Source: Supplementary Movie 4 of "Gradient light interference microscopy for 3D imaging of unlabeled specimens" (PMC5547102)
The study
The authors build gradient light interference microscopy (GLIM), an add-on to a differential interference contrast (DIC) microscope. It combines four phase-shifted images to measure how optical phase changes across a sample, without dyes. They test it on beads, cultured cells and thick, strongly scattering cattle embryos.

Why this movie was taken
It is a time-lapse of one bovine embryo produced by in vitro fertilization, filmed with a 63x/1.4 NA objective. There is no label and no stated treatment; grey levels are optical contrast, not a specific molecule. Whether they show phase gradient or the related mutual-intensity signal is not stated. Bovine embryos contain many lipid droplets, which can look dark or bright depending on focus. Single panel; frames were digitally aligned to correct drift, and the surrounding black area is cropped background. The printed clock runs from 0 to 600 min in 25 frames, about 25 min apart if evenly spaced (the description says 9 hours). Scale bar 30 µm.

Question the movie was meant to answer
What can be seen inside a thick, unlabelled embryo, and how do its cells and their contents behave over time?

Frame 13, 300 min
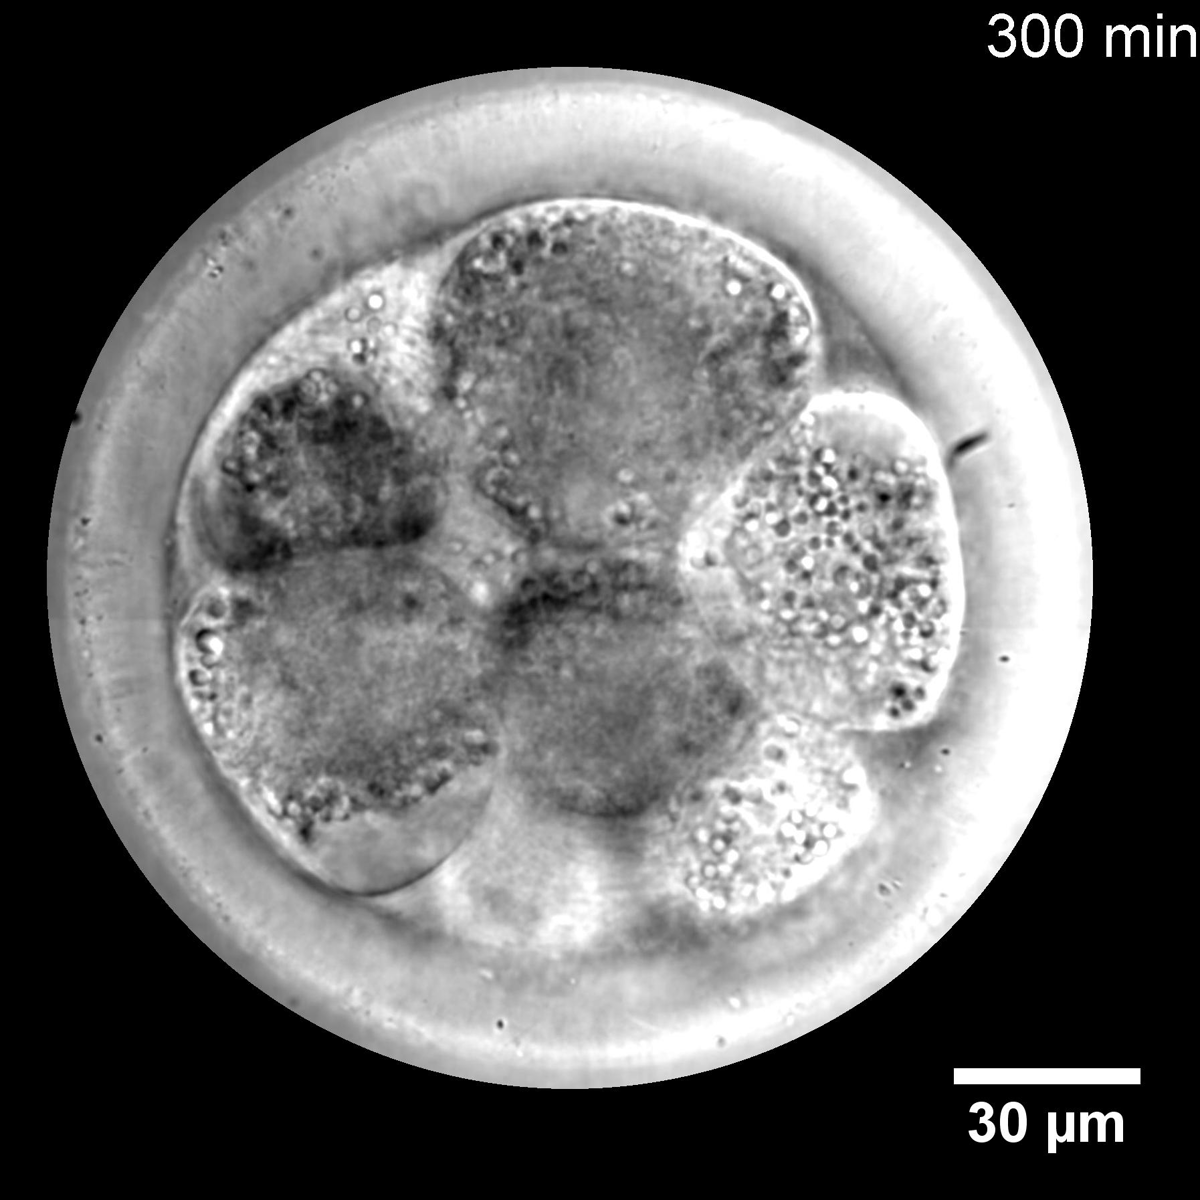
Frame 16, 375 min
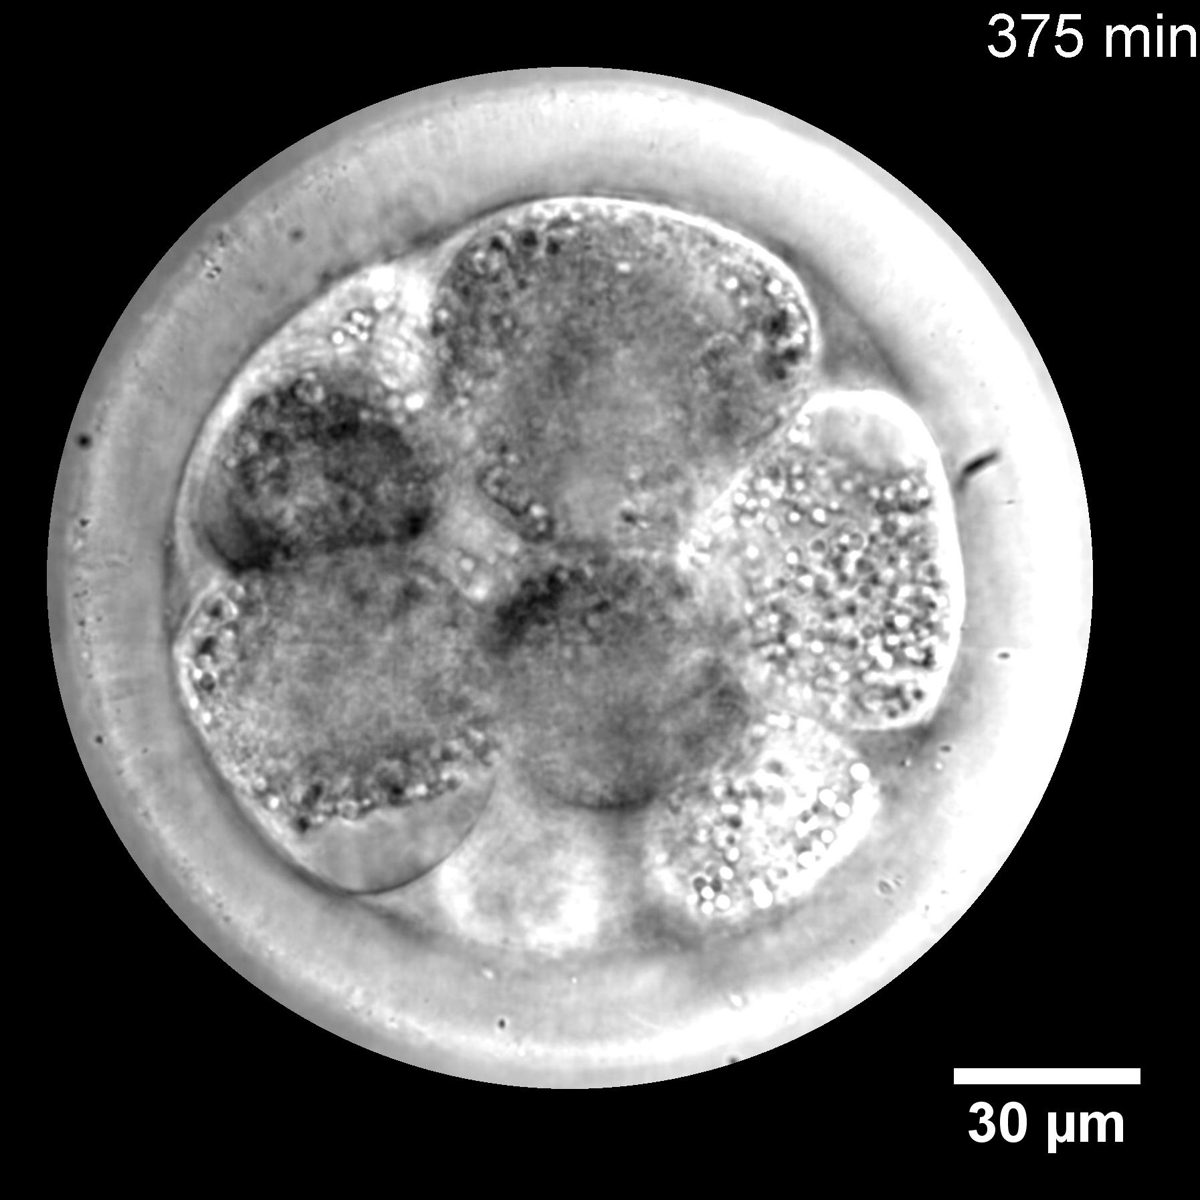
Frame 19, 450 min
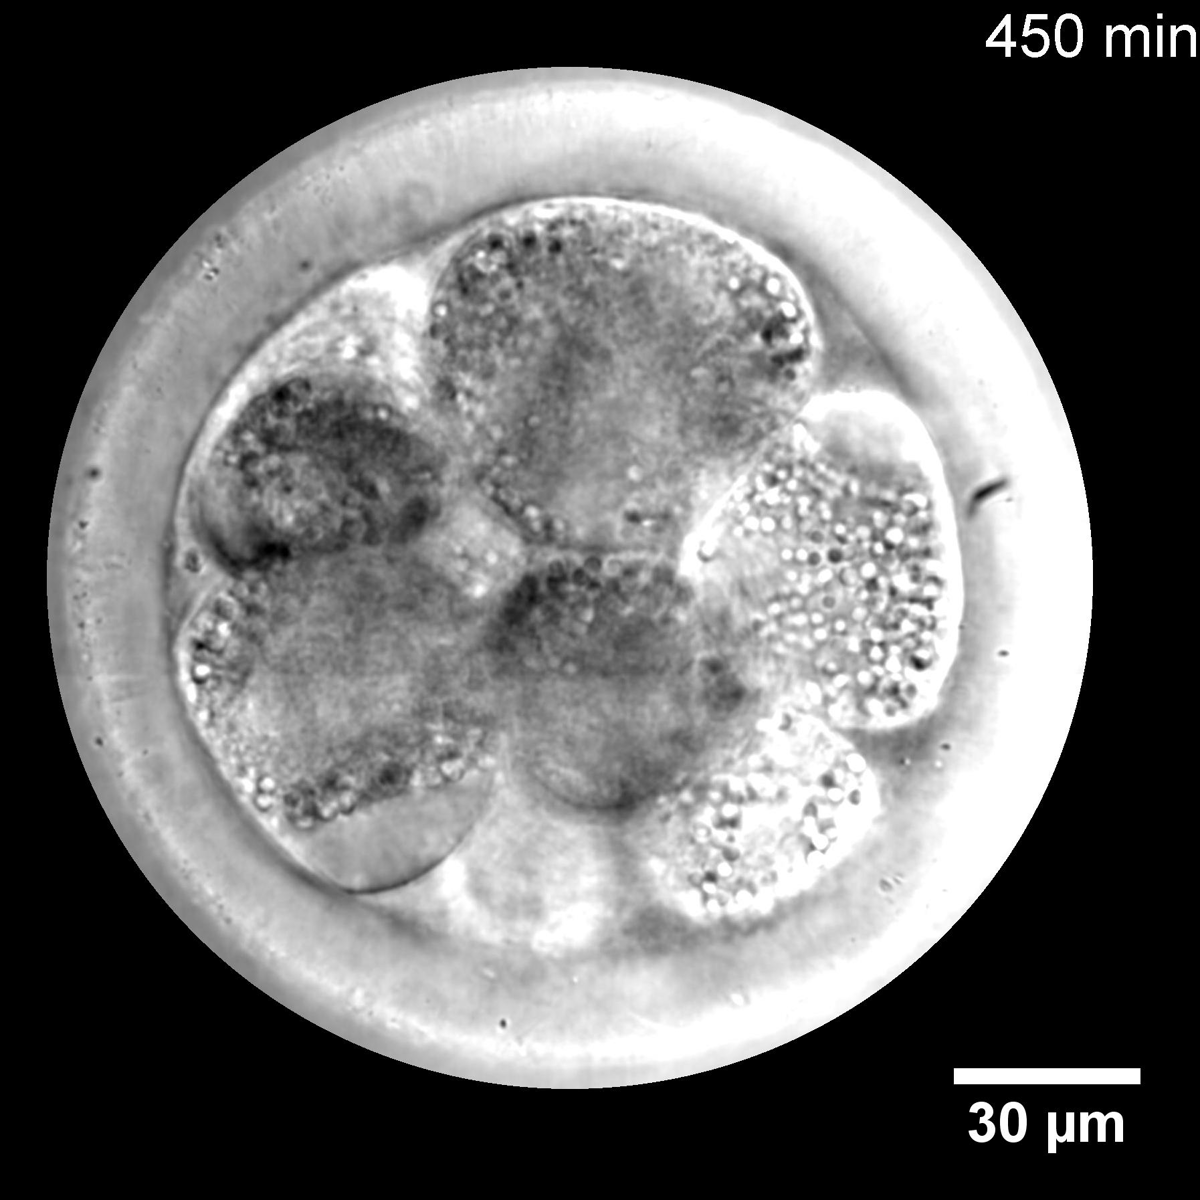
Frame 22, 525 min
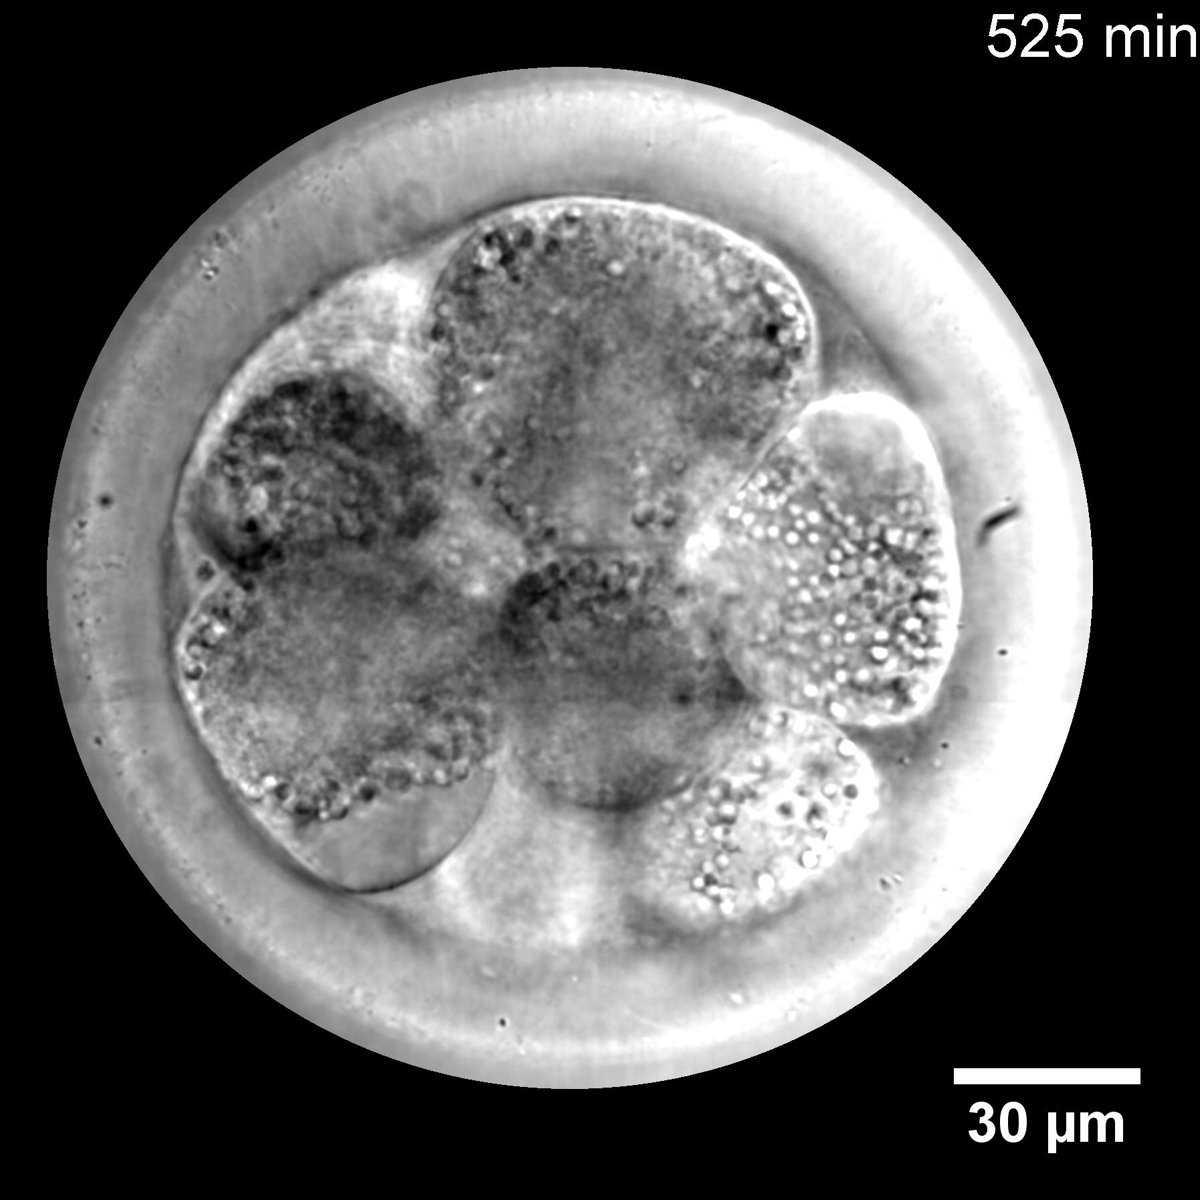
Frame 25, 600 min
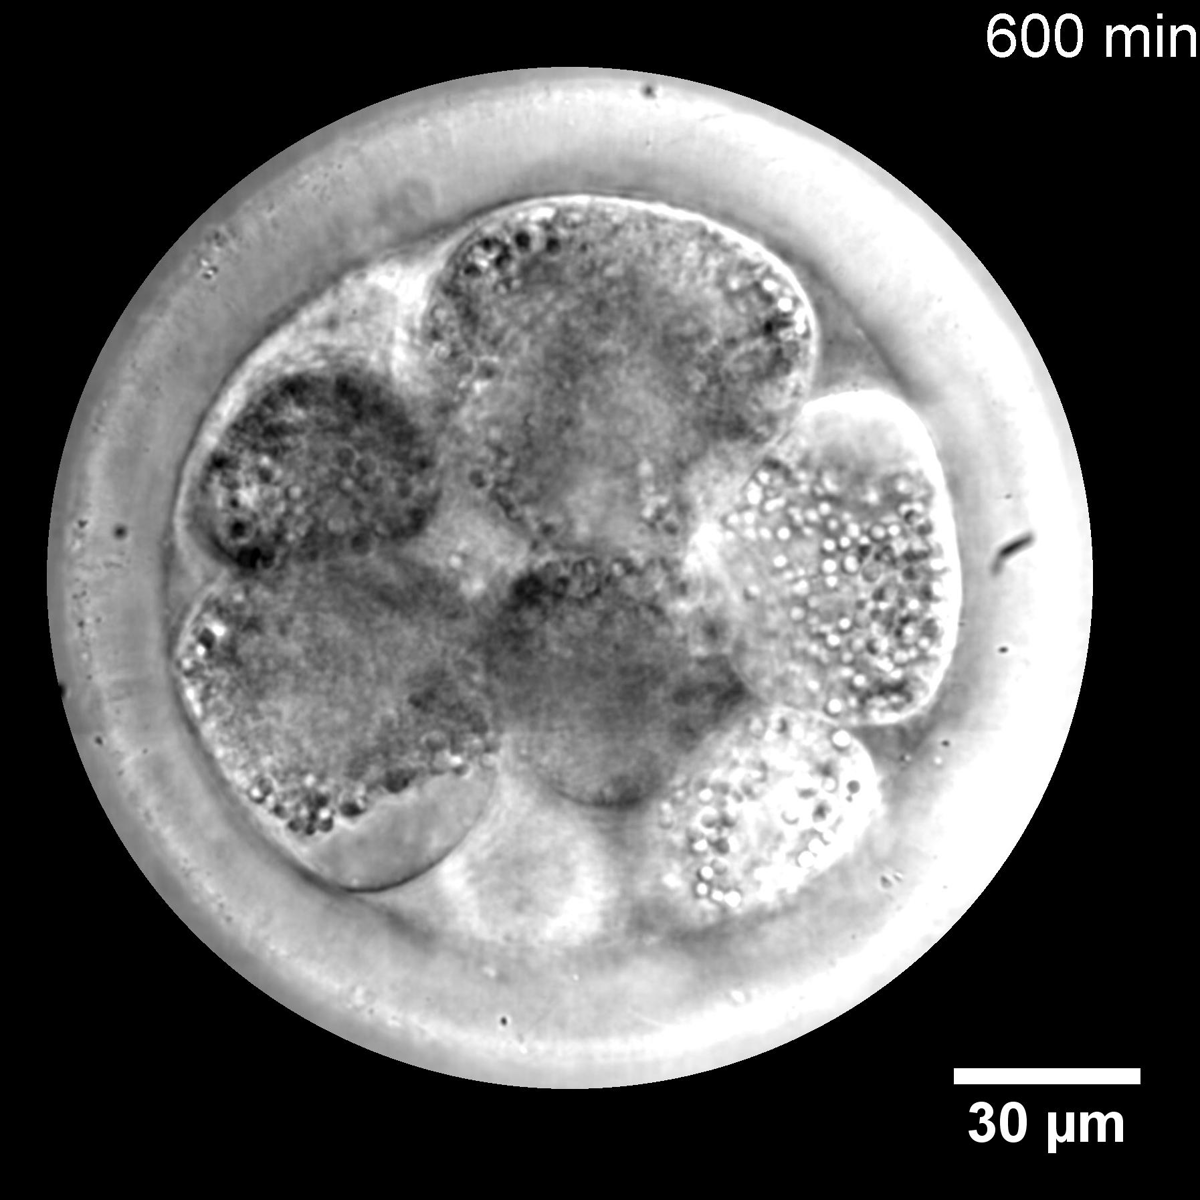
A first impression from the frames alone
The droplet population shifts abruptly and does not return. Seen: the lower, inner cytoplasm is nearly free of droplets from about 125 to 300 min. Between 300 and 325 min the field's lower edge advances (about 6 µm by the notes), the outer cap then loses its few droplets, and a clear patch opens at the inner tip. The arrangement lasts to 600 min while the outline barely changes. Inference: a stable layout that changes within one interval and holds suggests release of a constraint, such as cortical contraction, a collapsing mesh, or nucleus or spindle repositioning, rather than steady diffusion.

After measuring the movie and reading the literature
Fat droplets refill one zone within 25 minutes
In one cell of one cattle embryo, fat droplets filled a nearly empty zone within one 25-minute interval while two other zones emptied slowly at other times, so what looked like one irreversible jump was a series of local changes whose cause is unknown.

The key test cannot be run: with one plane every 25 minutes, droplets entering the zone cannot be followed, so spread within the plane and arrival from another depth remain unseparated, and no mechanism is tested.

What is seen is one fast refill, in one zone of one cell of one cattle embryo. The lower inner cytoplasm of the right-hand blastomere is nearly droplet-free until 300 min; by 325 min its texture rises from 11.7 to 16.6 and the droplet edge has advanced 6.8 µm. None of 1368 patch-steps in five other cells is as large. Debris outside the cell and a droplet cluster in its own corner stay in place, so this is not a stage or focus jump, and a rigid roll is unlikely.

Several measurements go against the finding as written. The box was drawn after seeing the change, and a fixed grid in the same cell did not pick the step out; it found equally large steps at frames 3>4 and 21>22. An overlapping grid found two comparable steps in the left cell, and one upper-left patch shows as large a lasting change. The zone had held droplets at 0-100 min, so its refill is a return, although poor landmark matches in several early frames leave part of the early clearing open to focus error. The cap and tip do not change together with it: their largest steps in the decline come at 350-375 and 375-400 min. Only those two zones keep their late state.

A single release of a constraint is therefore not supported. Ordinary droplet rearrangement is the likelier account. In mouse embryos droplets average 233 nm/min, nearly 6 µm of path in 25 min, but on convoluted, uncoordinated tracks, so the comparison is loose. Matched core patches move only about 0.3 µm, so the matched part of the field does not slide as a block. A neighbour or smooth lobe shifting in depth remains a serious rival.

Movie 3, the one independent embryo opened, does not show the same event; one of its cells loses droplets from a zone over hours, partly confounded by an image jump. Movie 9 is this same recording.

The paper describes none of this. Its text uses the movie for contrast, and Supplementary Figure 8 shows this very embryo at 250 min, before the refill, only to compare methods. Figures 4 and 5 show other embryos. Beyond the mouse work, what is left is one unexplained refill in one cell, worth fast 3D filming but no wider claim.

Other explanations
1. A smooth body, droplet-poor lobe or neighbouring cell shifting in depth, changing what lies in the optical section: about 25%. For: one plane; incoming droplets look small and bright, and the paper says droplet contrast flips through focus; the lower-right neighbour also changes in frames 13-16. Against: debris and corner cluster remain in focus, which excludes a stage shift but not local motion in depth.
2. Release of a constraint (cortical contraction, mesh collapse, nucleus or spindle repositioning): about 10%. For: step size and little outline change by eye. Against: cap and tip change at other times, the zone was filled before, and similar large steps occur at 3>4 and 21>22. No actin, microtubule or nuclear signal exists.
3. Rigid roll or tilt: about 3%. Against: corner cluster within 1 px at 13>14.
4. Drift, refocus or display scaling at 300-325 min: about 2%. Whole-frame match 0.75, like its neighbours. This rival is stronger for the early clearing, where landmarks match poorly.
5. Onset of degeneration, compatible with the others: no division is seen and frame-to-frame change falls from 1.01 to 0.82, resembling the paper's index before death. Death of this embryo is not shown.

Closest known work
Nearest opened: PMC3238212, label-free time-lapse of mouse preimplantation embryos. Same: droplets move continuously, 233 nm/min, slowed by nocodazole and cytochalasin D. Differs: mouse, drug tests in morulae, movement described as uncoordinated between regions. Left as new here: one zone-wide refill in one bovine blastomere, without mechanism.
PMC10217358 (opened in part): fixed bovine and porcine embryos, droplet number, size and area; no dynamics.
PMC5547102 (source, opened): global internal dynamics only.
Search abstracts only, not opened: PMC8982894 (mouse cortical contraction waves) and PMC4920167 (CARS of mouse droplets).

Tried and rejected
Droplet peak counts failed as a test. Block matching to follow entering droplets, with inverted contrast and 55 px search, was mostly at chance, although the method matches 60-70% of core patches in most late intervals. Fixed-grid test in the right cell did not pick out the 13>14 step. Persistence test did not make it unique. Focus jump and rigid roll rejected for 300-325 min only. Automatic edge threshold unreliable after frame 18, used only at 13-14. A first script failed for a missing module. No nuclear membrane or nucleolus identified by eye in the clear tip: neither shown nor excluded.

